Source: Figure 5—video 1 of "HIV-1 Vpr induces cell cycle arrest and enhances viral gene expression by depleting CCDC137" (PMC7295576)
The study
The authors look for human proteins targeted by the HIV-1 accessory protein Vpr, which is known to affect the host cell cycle, and test what one candidate, the nuclear protein CCDC137, does in cultured cells and primary cells.

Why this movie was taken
To follow living cells after knockdown of CCDC137, without virus infection or Vpr. U2OS cells (human bone osteosarcoma line) stably express mClover-hGeminin (1–110 aa), a green FUCCI-type cell-cycle reporter that is depleted in G1 and present in G2/M. Upper row: cells transduced with a pLKO lentiviral vector carrying no shRNA (control). Lower row: vector carrying shRNA against CCDC137. Columns, left to right: transmitted light (called phase contrast in the caption; the methods list DIC), mClover-hGeminin (green), overlay. Imaging started 36 h after transduction, one image every 30 min for 72 h (about 145 time points; the file repeats frames). No clock or scale bar is visible in the first and last frames, and no scale is stated.

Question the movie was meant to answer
How do cell division, reporter fluorescence and cell fate over time compare between control and CCDC137 shRNA cells?

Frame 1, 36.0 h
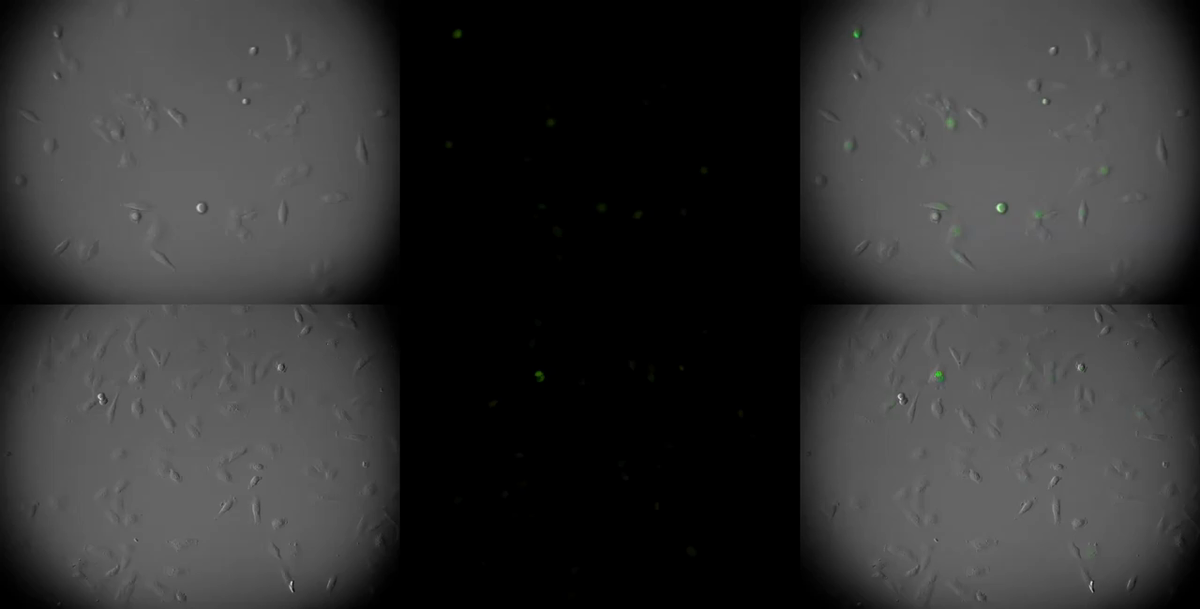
These U2OS cells are adherent, cycling osteosarcoma cells, and their mClover-hGeminin(1–110) is a readout of protein destruction. From other work, the ubiquitin ligase APC/C with Cdh1 degrades this fragment from late mitosis through G1. Once APC/C is inhibited near S-phase entry, the reporter builds up in the nucleus through S and G2 until division clears it. Lentiviral shRNA lowers CCDC137 mRNA, and existing protein then has to turn over, so the movie asks whether cells losing this nuclear protein still complete that cycle. With no Vpr present, any difference would have to come from the knockdown or an off-target effect of the shRNA.

At 36 h both populations look mostly healthy, with spread or spindle-shaped, attached cells. The control holds several geminin-positive nuclei among dark cells, as expected of an unsynchronised culture, and one rounded, positive cell is probably entering mitosis. In the knockdown well most nuclei are faint or dark, and one cell is bright with a notched, lobed signal, perhaps an irregular nucleus or a cell in trouble; one frame cannot tell. The knockdown field starts with clearly more cells, so later comparisons should be made against each row's own start. No arrest or widespread death is evident yet.

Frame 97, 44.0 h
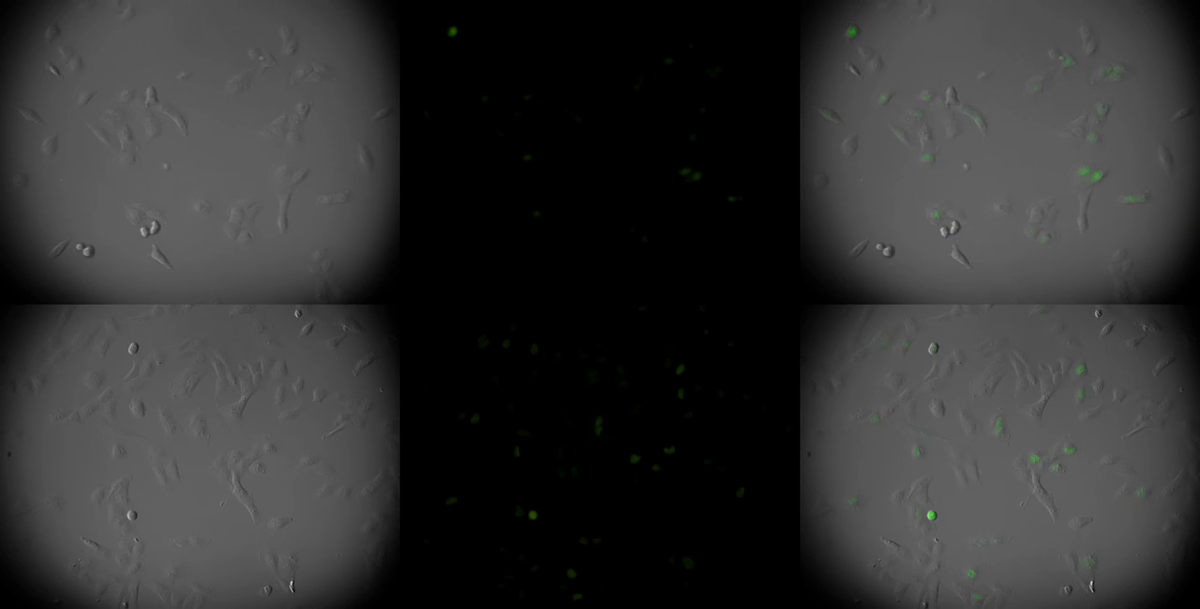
Cells in both wells are still entering and finishing mitosis, so the knockdown has not yet stopped the cycle. In the control, a geminin-positive cell rounds up at 42.5 h and is replaced by two rounded daughters without obvious reporter by 44.0 h, with a second dark pair nearby. That is what APC/C destruction of the fragment at mitotic exit predicts.

In the knockdown well, the bright lobed cell is neither arrested nor dying: it rounds up by 38.5 h with reporter filling it, probably because the nuclear envelope has broken down. By 39.0 h it is a pair of daughters with almost no reporter, and these flatten onto the dish by 39.5 h. The lobed nucleus therefore did not prevent a quick, normal division. Several other knockdown cells round and pair just as quickly between 36 and 44 h, and a rounded, strongly positive cell at 44.0 h is probably entering mitosis.

Dim positive nuclei gradually become more numerous in the knockdown well. Control nuclei also brightened until 42.5 h, so ordinary S/G2 progression could explain much of this. A G2 delay remains possible, but it would require the same nuclei to stay positive.

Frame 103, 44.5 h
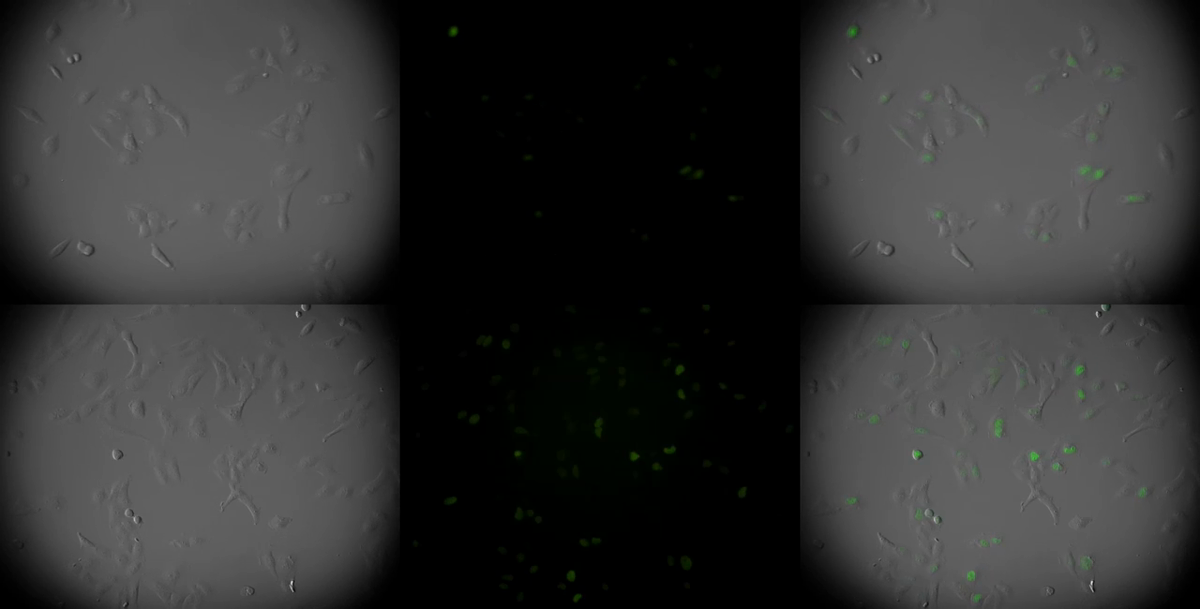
Mitotic exit still works in the knockdown well. The rounded, strongly positive cell from 44.0 h has split into two small rounded daughters, and most of its geminin reporter is gone within 30 min. This confirms that it was in mitosis and fits APC/C destroying the fragment as the cell divides. Another cell has rounded up, its elongated nuclear signal now compact and brighter, so it is probably entering mitosis. Control cells are doing the same: a fresh rounded pair without obvious reporter has appeared, and the earlier daughters near the lower edge are flattening back onto the dish.

Many dim knockdown nuclei brighten together, but a diffuse background haze rises in the same frame. Unsynchronised cells would not accumulate geminin in one step, so this is probably a change in exposure or display and is not evidence of G2 arrest. Any CCDC137 effect must be sought in how long individual nuclei stay positive.

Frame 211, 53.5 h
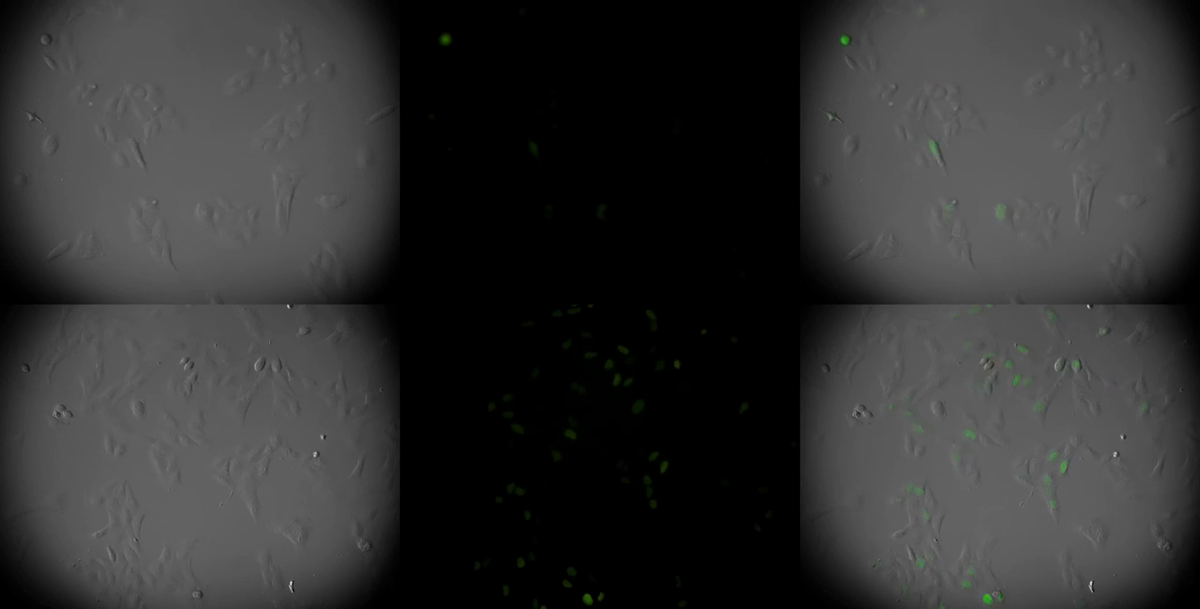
The two populations are starting to separate. Control cells go through a run of divisions: several round up together near 46.0 h, a bright positive cell rounds at 47.5 h and is a dark pair by 48.5 h, and a neighbour that only half rounds at 47.5 h respreads and clears its reporter by 51.5 h. Visibly positive control nuclei fall from about 19 at 48.5 h to about 4 at 53.5 h. Most of these cells are probably now in G1, with APC/C-Cdh1 degrading the fragment.

Knockdown cells also still enter mitosis, with rounded, positive cells at 47.5 and 50.5 h and paired rounded cells at 53.5 h. Yet about 50 of their nuclei are positive at 53.5 h, after the haze has faded, and one small cluster can be followed as positive from about 49.0 h. This hints at slower passage through S/G2 but is not arrest: one bright control cell has stayed positive for more than 17 h, since recording began, and its nucleus only becomes rounder near 52 h without the refractile rounding of mitosis. Cell density and cycle phase also differ between wells.

The fading haze supports an imaging contribution to the earlier group brightening. Two small, refractile, reporter-negative bodies in the knockdown well may be dying cells, but widespread death is absent.

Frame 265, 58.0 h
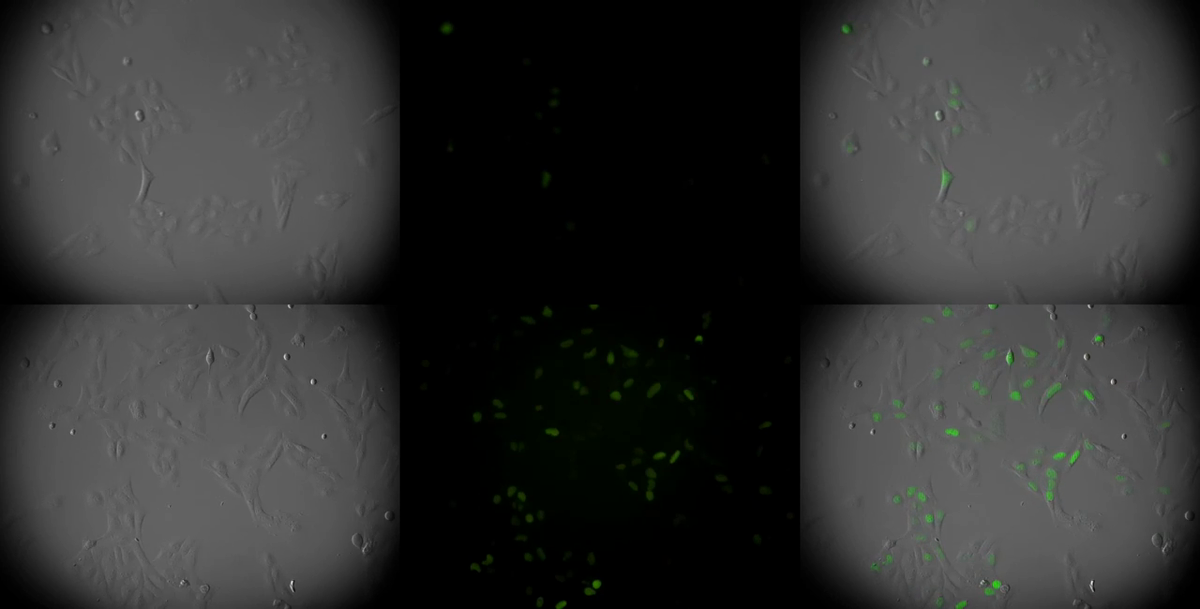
Many knockdown cells are staying in S/G2 while control cells keep cycling. In the column of neighbouring geminin-positive nuclei followed since about 49 h, the same nuclei remain positive and brighten through 58.0 h, so they have probably kept APC/C-Cdh1 off without dividing. This strengthens the case for a delay in S/G2, although nine hours can still be normal. The haze in this well rises again, so the brightening is partly optical, but the persistence is not.

The block is incomplete: two knockdown cells round up strongly positive near 54.0 h, and another at 55.5 h. Control cells divide quickly; one positive cell rounds at 55.0 h and is a pair with little reporter by 55.5 h. The single long-positive control cell is the exception: it has held its reporter for 22 h without dividing, and its smooth round signal has not changed for hours, so it is arrested or in trouble rather than in ordinary mitosis.

Small refractile bodies are increasing in the knockdown well, and some persist for hours instead of flattening like daughters. They are probably dying cells or fragments, but most cells remain attached.

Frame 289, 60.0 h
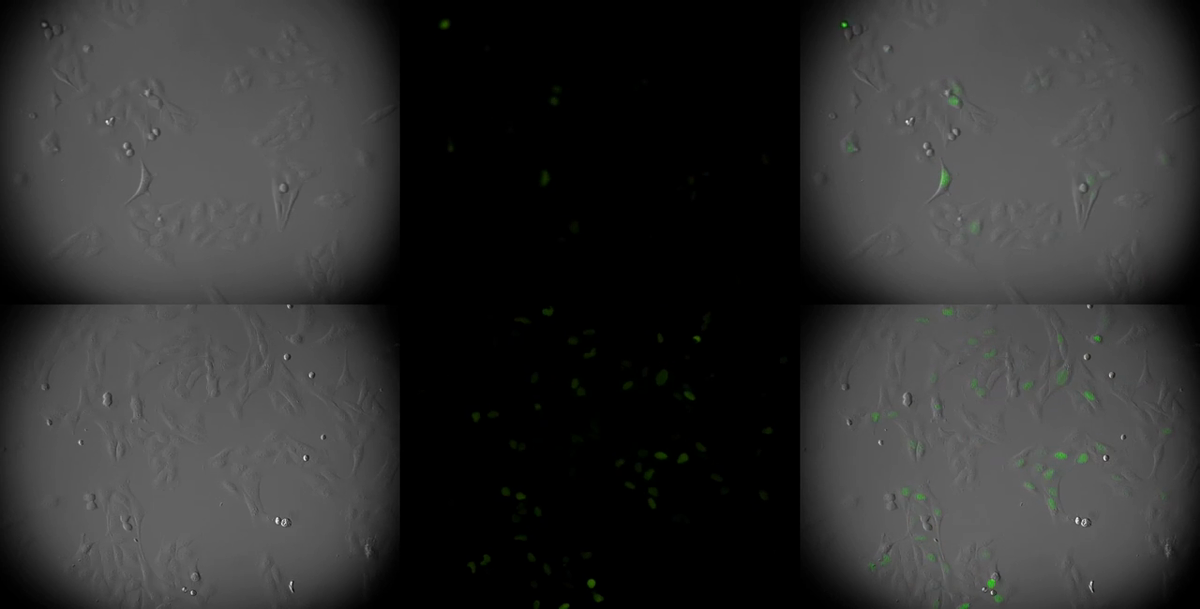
Some of the geminin-positive knockdown cells now complete mitosis, so any delay in S/G2 can be overcome. Three round up strongly positive by 59.0 h. By 59.7 h all three have lost most of their reporter and paired or dividing cells lie in their places, so APC/C still switches on promptly at mitotic exit. One was a bright, attached nucleus at 58.0 h. More rounded pairs form by 60.0 h. The followed column of nuclei nevertheless stays positive, now for about 11 h, so progress varies between cells. General dimming as the haze fades is optical.

Near the lower middle of the knockdown well, an irregular cluster of refractile, reporter-negative bodies appears at 58.7 h and persists as compact remnants, probably a cell blebbing and dying.

Control cells also divide in a burst, but several pairs show no obvious reporter in the frames before rounding. Weak reporter expression may therefore undercount control S/G2 cells, which weakens my comparison of positive numbers. The stalled control cell looks fragmented and is probably dying.

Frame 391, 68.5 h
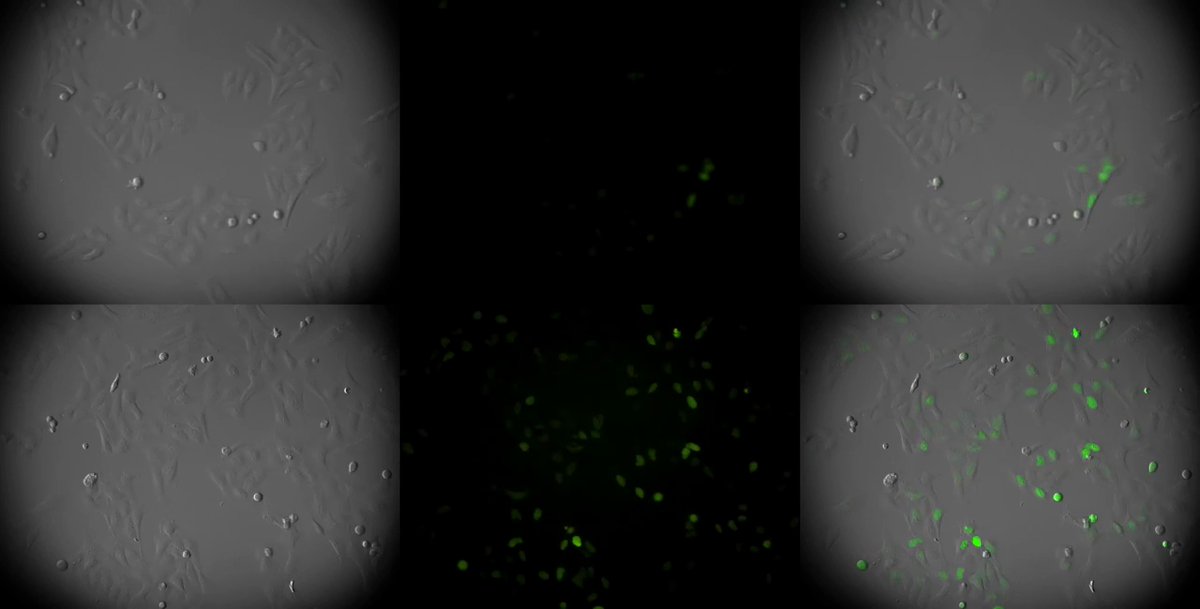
The knockdown population is moving toward several fates: prolonged S/G2, slow mitosis and probable death. Many more nuclei are geminin-positive than at 60.0 h, about 80 against 50, and some are brighter. Haze exaggerates the dimmest, but individual cells support persistence. One compact, crescent-shaped positive cell near the top of the well stays positive throughout these 8.5 h, then becomes very bright, angular and refractile, so it has probably begun dying.

The long-followed column holds through 65.5 h, then breaks up as its cells round, positive, from 66.0 h. Some clear the reporter within about half an hour to an hour. One cell round since 66.5 h and a granular neighbour round since 65.5 h are still positive and undivided at 68.5 h. At least some of the column has therefore reached mitosis late, and part of the delay now seems to fall within mitosis itself.

Rounded or refractile knockdown cells are now scattered widely; some are probably mitotic, but a granular, blebbed cell looks apoptotic.

Control cells are not flawless. One long-positive cell rounds at 64.0 h and is still round and unpaired at 68.5 h despite losing its reporter after 67.0 h, suggesting slow or failed division. Another rounds by 66.0 h and is a reporter-poor group of three rounded bodies by 66.5 h, perhaps a multipolar division. Most of the well remains geminin-low.

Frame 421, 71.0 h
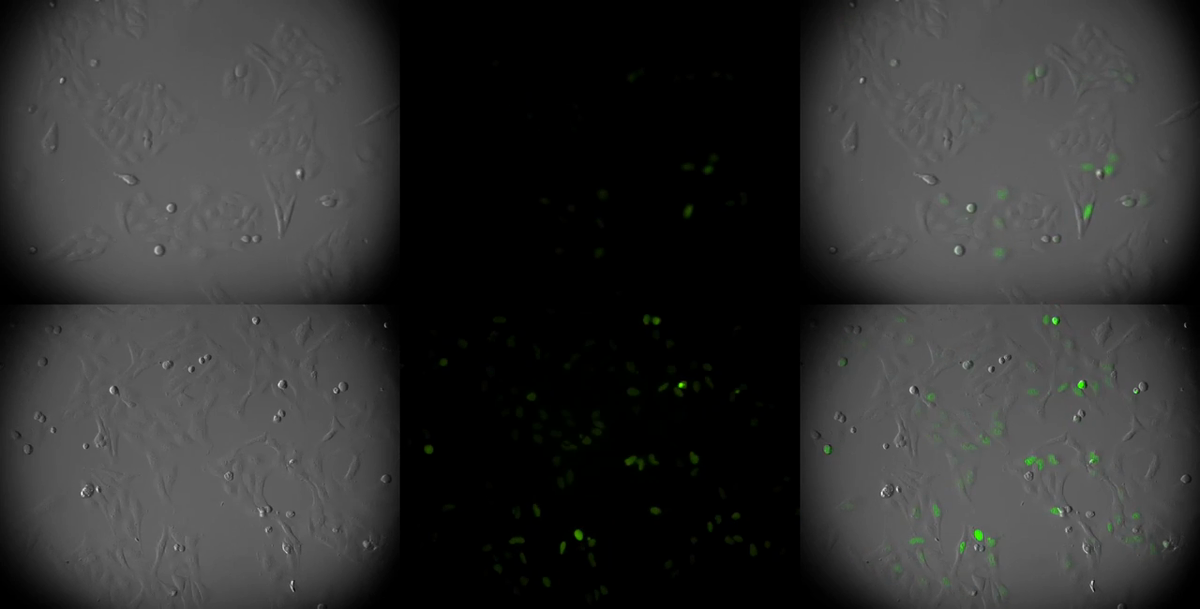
Knockdown cells keep leaving S/G2 one at a time, but some spend hours in mitosis before APC/C clears their geminin. Two rounded, positive cells right of centre, products of the long-followed column, lose their signal only now: one, round since about 65.5 h, is dark by 70.0 h, and the other, round since 66.5 h, is gone by 71.0 h among dark rounded bodies. That is four hours or more of rounding, against an hour or less in the quick divisions, so a spindle-checkpoint delay is plausible; the granular first cell may instead have died. A large nucleus in the upper right stays positive until 70.5 h, then disappears as a very bright, rounded cell appears beside its place, probably the same cell entering mitosis late. The brightest nucleus near the lower edge remains positive throughout. Widespread dimming at 71.0 h accompanies fading haze, so it is not synchronous exit.

Death is clearer: the granular, blebbed cell is a tight cluster of refractile bodies, consistent with apoptosis. The angular positive cell near the top breaks into bright pieces at 69.0 h and then persists as a small, bright sphere, so it is probably dying too.

Control cells continue rounding and forming pairs with little reporter. The isolated rounded control cell that never paired elongates and spreads again, so it has survived so far.

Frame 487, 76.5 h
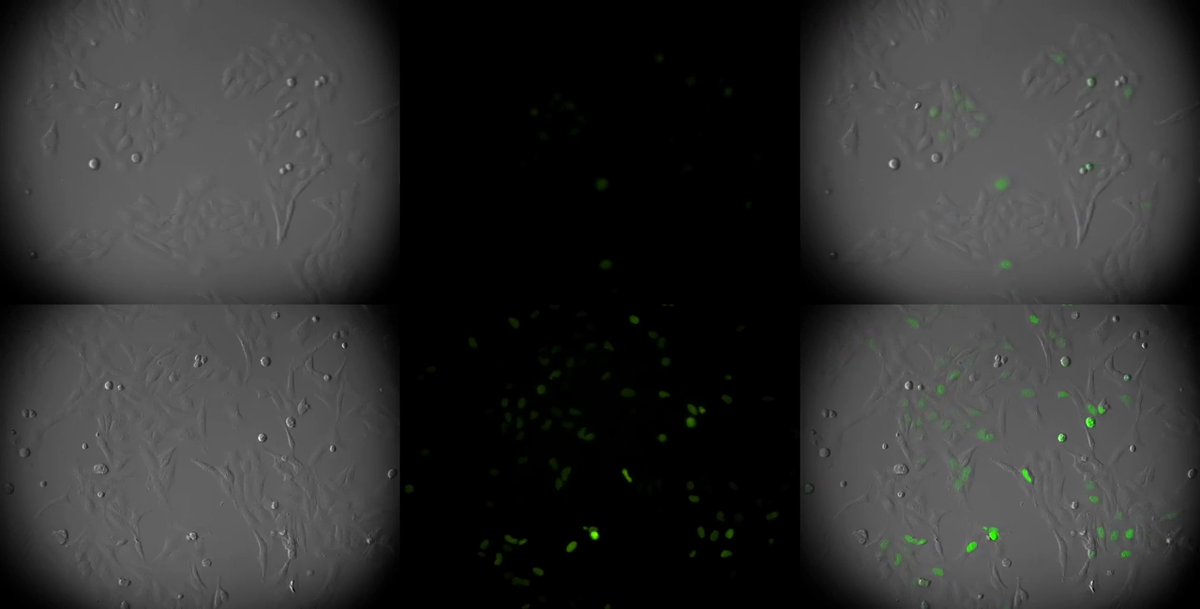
Knockdown cells are slow and uneven in leaving S/G2 rather than stopped. At 74.5 h several geminin-positive cells round up together. Two neighbours right of centre, attached and positive at 73.5 h, are round at 74.0 h and have cleared their reporter by 75.0 h, one leaving a dark pair, so they exited mitosis with APC/C active. A row of rounded, reporter-negative cells at 72.0 h disperses by 73.5 h, probably as daughters respreading, so rounding alone overstates death.

Other cells do not resolve. An elongated nucleus near the centre stays positive to 76.5 h. The very bright cell in the upper right, first taken for late mitotic entry, keeps its reporter for over five hours, suggesting prolonged mitosis or death rather than normal division. Another rounded, positive cell right of centre is undivided from 75.0 to 76.5 h. The small bright sphere at the top breaks into positive pieces by 72.0 h, confirming that it was dying, and the brightest cell near the lower edge becomes irregular beside refractile material, possibly dying while still positive. The blebbed remnants persist.

In the control, a bright spindle-shaped cell rounds at 73.0 h and is a reporter-poor pair by 74.5 h. The unpaired control cell that had respread rounds up again by 74.0 h without reporter. Two other control nuclei stay positive throughout, so long S/G2 is not unique to knockdown.

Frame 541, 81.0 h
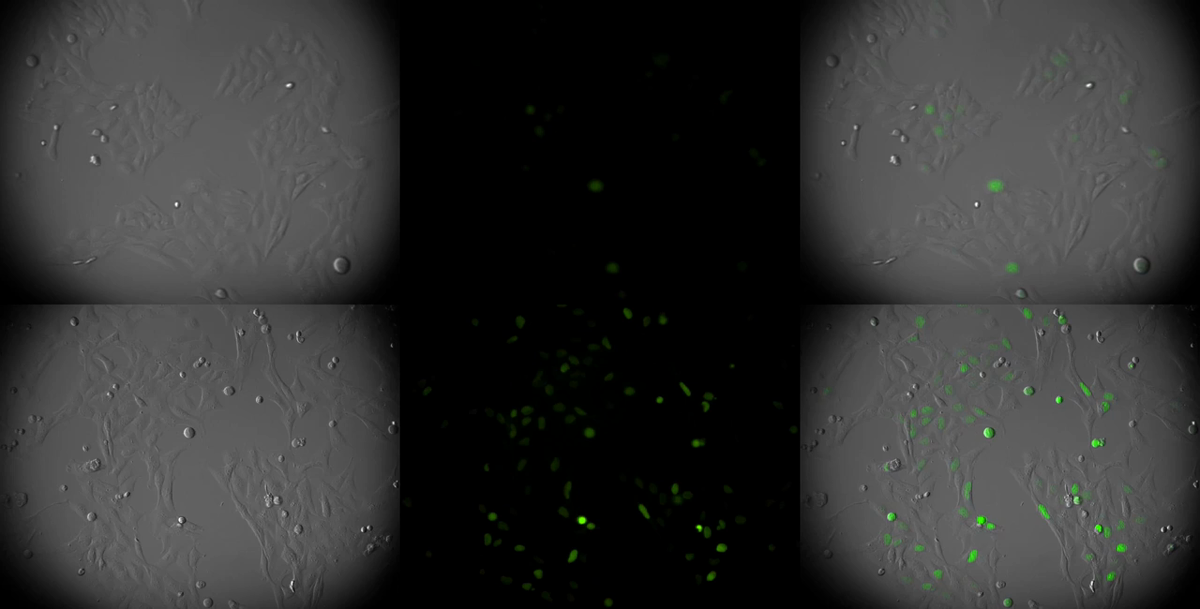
Some knockdown cells now stall or die before APC/C clears their geminin. One cell near the centre rounds up filled with reporter at 78.0 h and remains so, undivided, at 81.0 h. Prompt divisions in this well clear the signal within about an hour, so this suggests a delay before anaphase, perhaps through the spindle checkpoint.

Other cells look terminal. A positive attached nucleus upstream of the right-hand cluster condenses into a small bright crescent by 78.0 h and stays that way. Right of centre, an attached nucleus gives way to a ragged bright body at 78.0 h and then a small, very bright sphere, as expected of nuclear condensation in a dying cell. The rounded, positive cell near it vanishes at the same time without leaving daughters; it may have drifted off, so its loss is not evidence of mitotic exit. The brightest cell near the lower edge stays compact and positive. The elongated nucleus near the centre is still in S/G2. Exit is not abolished: near the lower left, a cell that is round and positive at 79.5 h has become a dark, lobed, dividing body by 80.0 h.

Control cells produce a row of small, reporter-poor rounded cells at 79.5 h that largely disperses by 80.0 h, consistent with division and respreading. Still, the unpaired control cell stays rounded until about 78 h before becoming irregular, and the two long-positive nuclei persist.

